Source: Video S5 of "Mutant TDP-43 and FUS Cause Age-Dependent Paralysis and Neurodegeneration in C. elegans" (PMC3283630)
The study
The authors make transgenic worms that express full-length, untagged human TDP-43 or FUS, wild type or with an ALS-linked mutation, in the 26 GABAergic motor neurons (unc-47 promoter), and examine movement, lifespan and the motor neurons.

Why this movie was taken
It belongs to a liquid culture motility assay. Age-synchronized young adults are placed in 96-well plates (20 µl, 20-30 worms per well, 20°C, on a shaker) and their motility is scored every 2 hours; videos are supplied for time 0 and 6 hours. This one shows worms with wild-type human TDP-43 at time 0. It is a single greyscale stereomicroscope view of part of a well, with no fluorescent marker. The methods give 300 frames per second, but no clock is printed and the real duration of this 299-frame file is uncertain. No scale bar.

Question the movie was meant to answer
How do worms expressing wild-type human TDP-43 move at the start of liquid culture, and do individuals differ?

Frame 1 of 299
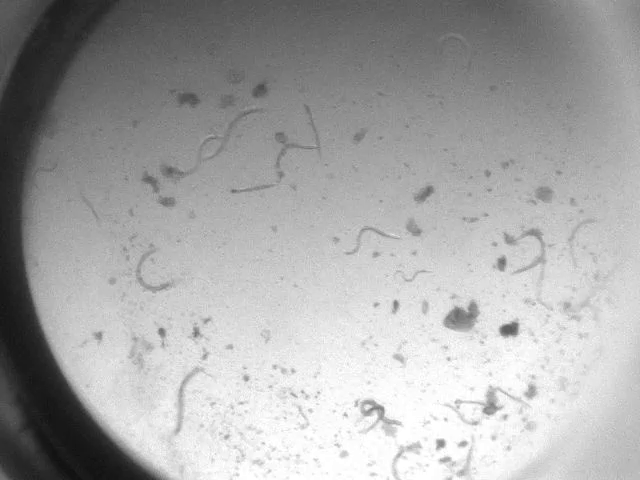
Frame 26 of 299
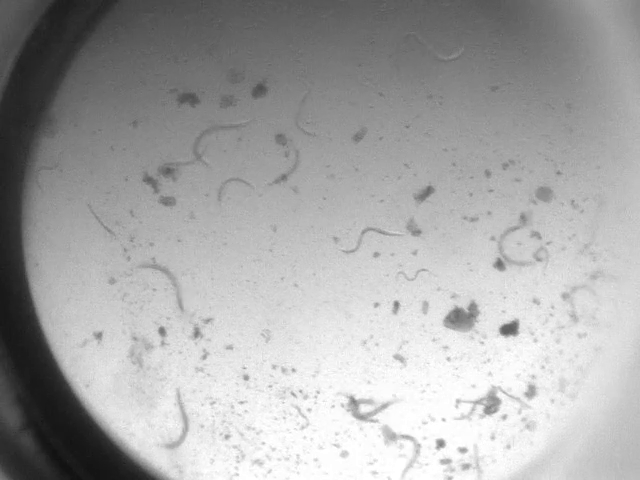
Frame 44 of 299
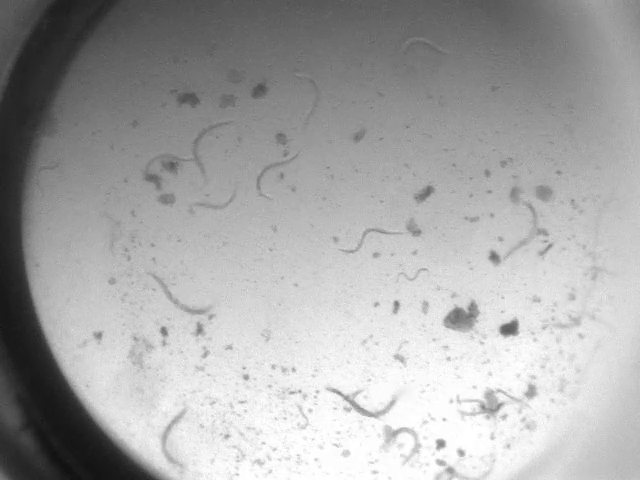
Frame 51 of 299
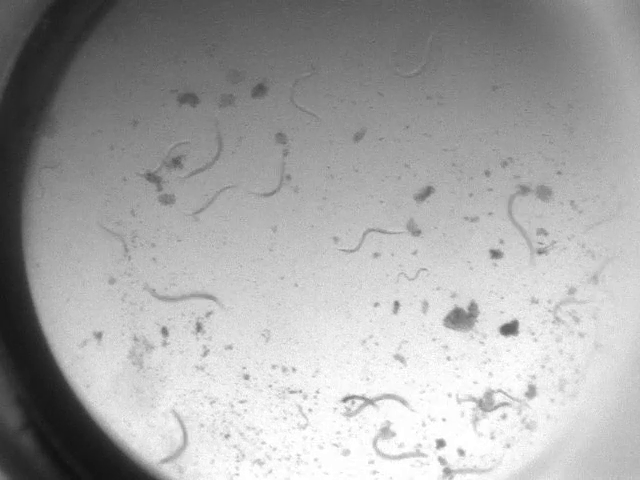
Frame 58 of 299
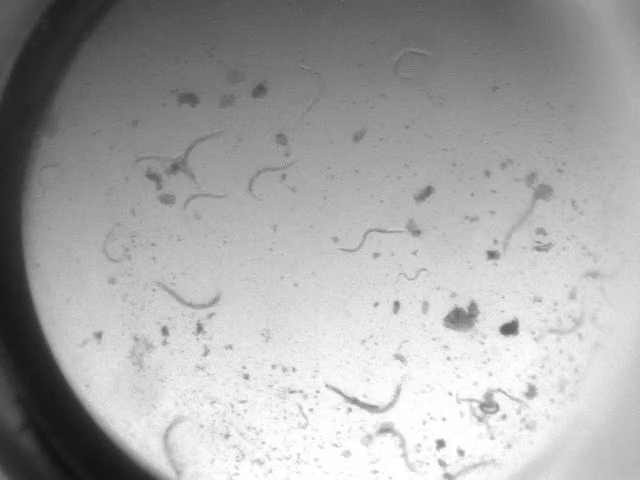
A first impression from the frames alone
A complete-looking bending wave runs more than twenty times slower than in neighbouring swimmers, then stalls. Seen: this adult makes no swimming stroke, but the bend at its free end unrolls by about frame 60. An opposite bend forms there and moves back to about 0.3 of the body length, and the posture freezes in a hooked S near frame 180. The half cycle takes about 170 frames, against 6-8 in swimmers. Known: worms without GABA swim slowly but far faster than this, and worms in liquid can alternate swimming with quiescence. Inference: the spatial pattern of bending is partly kept while its rate collapses, so this looks more like entry into a rest state or very low motor drive than loss of alternation. The movie's swim-or-not impression would miss it, and a binary motility score might count it as paralysed.

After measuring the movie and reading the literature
Non-swimming worm bends slowly; some controls do too
One worm that seemed not to swim was passing a single slow bend along its body before almost stopping, and a few worms without TDP-43 in the same study (one traced, two judged by eye) also bend slowly, so TDP-43 is not needed to explain it.

What is not tested comes first. Nobody touched these worms, filmed them longer or imaged their neurons, so the cause of the slow bending stays open.

The slow bending itself is real. I traced the midline of the one worm in question. A bend near its free end travels along the body and a bend of opposite sign forms behind it. A boundary between bends moves from 0.28 to 0.52 of body length over 240 frames, at 0.0026 lengths per frame at first, about a quarter of that after frame 60, and 0.0003 after frame 180. Swimmers need about 7-11 frames per half cycle; this worm needs at least 170, some 15-24 times longer. Nearby particles move about 2 pixels or less, and a motionless worm traced the same way hardly changes.

Only half a cycle is seen, and the right quarter of the body barely bends. The final wavelength is near half the body length, with stronger peak curvature than in swimmers. That suggests crawling, which is described as slower, more curved and shorter in wavelength. But my automatic count of bends did not separate swimmers from this worm, so the point is likely, not shown.

Worms without TDP-43 also do it. In the unc-47p::GFP well one traced worm carries a slow travelling bend. In the N2 well two worms reshape slowly, judged by eye because tracing failed. That is 2 of 5 other movies. Against a general rule, one traced N2 worm and two traced mutant TDP-43 worms showed no clear wave. TDP-43 is therefore not needed, though it might still change how often this happens.

The likeliest explanation is a low-activity state. Worms in liquid are known to alternate swimming with quiescence, scored as fewer than two body bends per five seconds whatever the head does. At an assumed 30 frames per second this worm qualifies. The reader's 'entry into rest' fits this animal alone: the GFP worm sped up again and one N2 worm began from stillness. Early quiescence is also rare in the published assay. Loss of GABA slows undulation, and the clump may have been touched, so neither is excluded.

The source paper scores worms as paralysed or not and plots 0% at time 0. Its movies contain non-swimming worms that still bend, so the caution about binary scoring is fair. As a discovery it is modest.

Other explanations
1. TDP-43-induced weakness or reduced GABA signalling (about 10%): GABA mutants undulate more slowly, more so in liquid, and unc-25 has long quiescent bouts. Against: 3 slow worms without TDP-43. Frequency by genotype was not tested.
2. Hindrance by the clump, surface adhesion or confinement at the bottom (about 10%): one end reaches the clump's edge and the outlines fuse near frames 66-82, so contact is not excluded. Against: the wave began earlier, and the traced GFP worm has no clump at its ends. Adhesion is untested.
3. Passive drift, roll or fluid motion (about 2%): against, opposite curvature forms at the tip and travels while nearby particles move about 2 px or less, and the motionless worm shows no such change. The smallest particle drift was not zero.
4. Dying or injured animal (about 3%): cannot be excluded without touch.

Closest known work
Nearest, opened by passage: PMC2834598. Worms in liquid alternate swimming with quiescence, defined as fewer than two body bends per 5 s irrespective of nose/head movement; unc-25 has long bouts. Same: a non-swimming state that allows residual movement. Differs: bouts last minutes, rare early in wild type, no curvature waves described in the passages read. Left as new: only the curvature trace of a slow bend in such a state.
PMC7986531, opened by passage: GABA transmission mutants undulate at lower frequency, worse in swimming. Differs: swimming mutants; here animals without TDP-43 also bend slowly.
PMC4277086, opened by passage: crawling is slower, more curved and shorter in wavelength than swimming. Differs: this worm is in liquid and makes no progress.
PMC7478975, PMC6736843, PMC4646455: openings only, not opened; episodic swimming and rest, a locomotion-stop neuron that holds posture, a receptor for quiescence and posture.

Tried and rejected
Drift or fluid motion: rejected. TDP-43 as a necessary cause: rejected by 1 GFP worm and 2 N2 worms. Crawl-like versus swim-like shape: suggested by the short wavelength and higher peak curvature (7-12 against a swimmer median of 5.7 rad/L), but the sign-change count did not separate them, so left as likely, not shown. Tracing the two bright N2 worms and one GFP worm failed (lengths of 26-27 px show broken outlines); their rms values are not used. One N2 worm at (430,270) was almost static and is not a repeat. Width as a test of stage: rejected for focus.

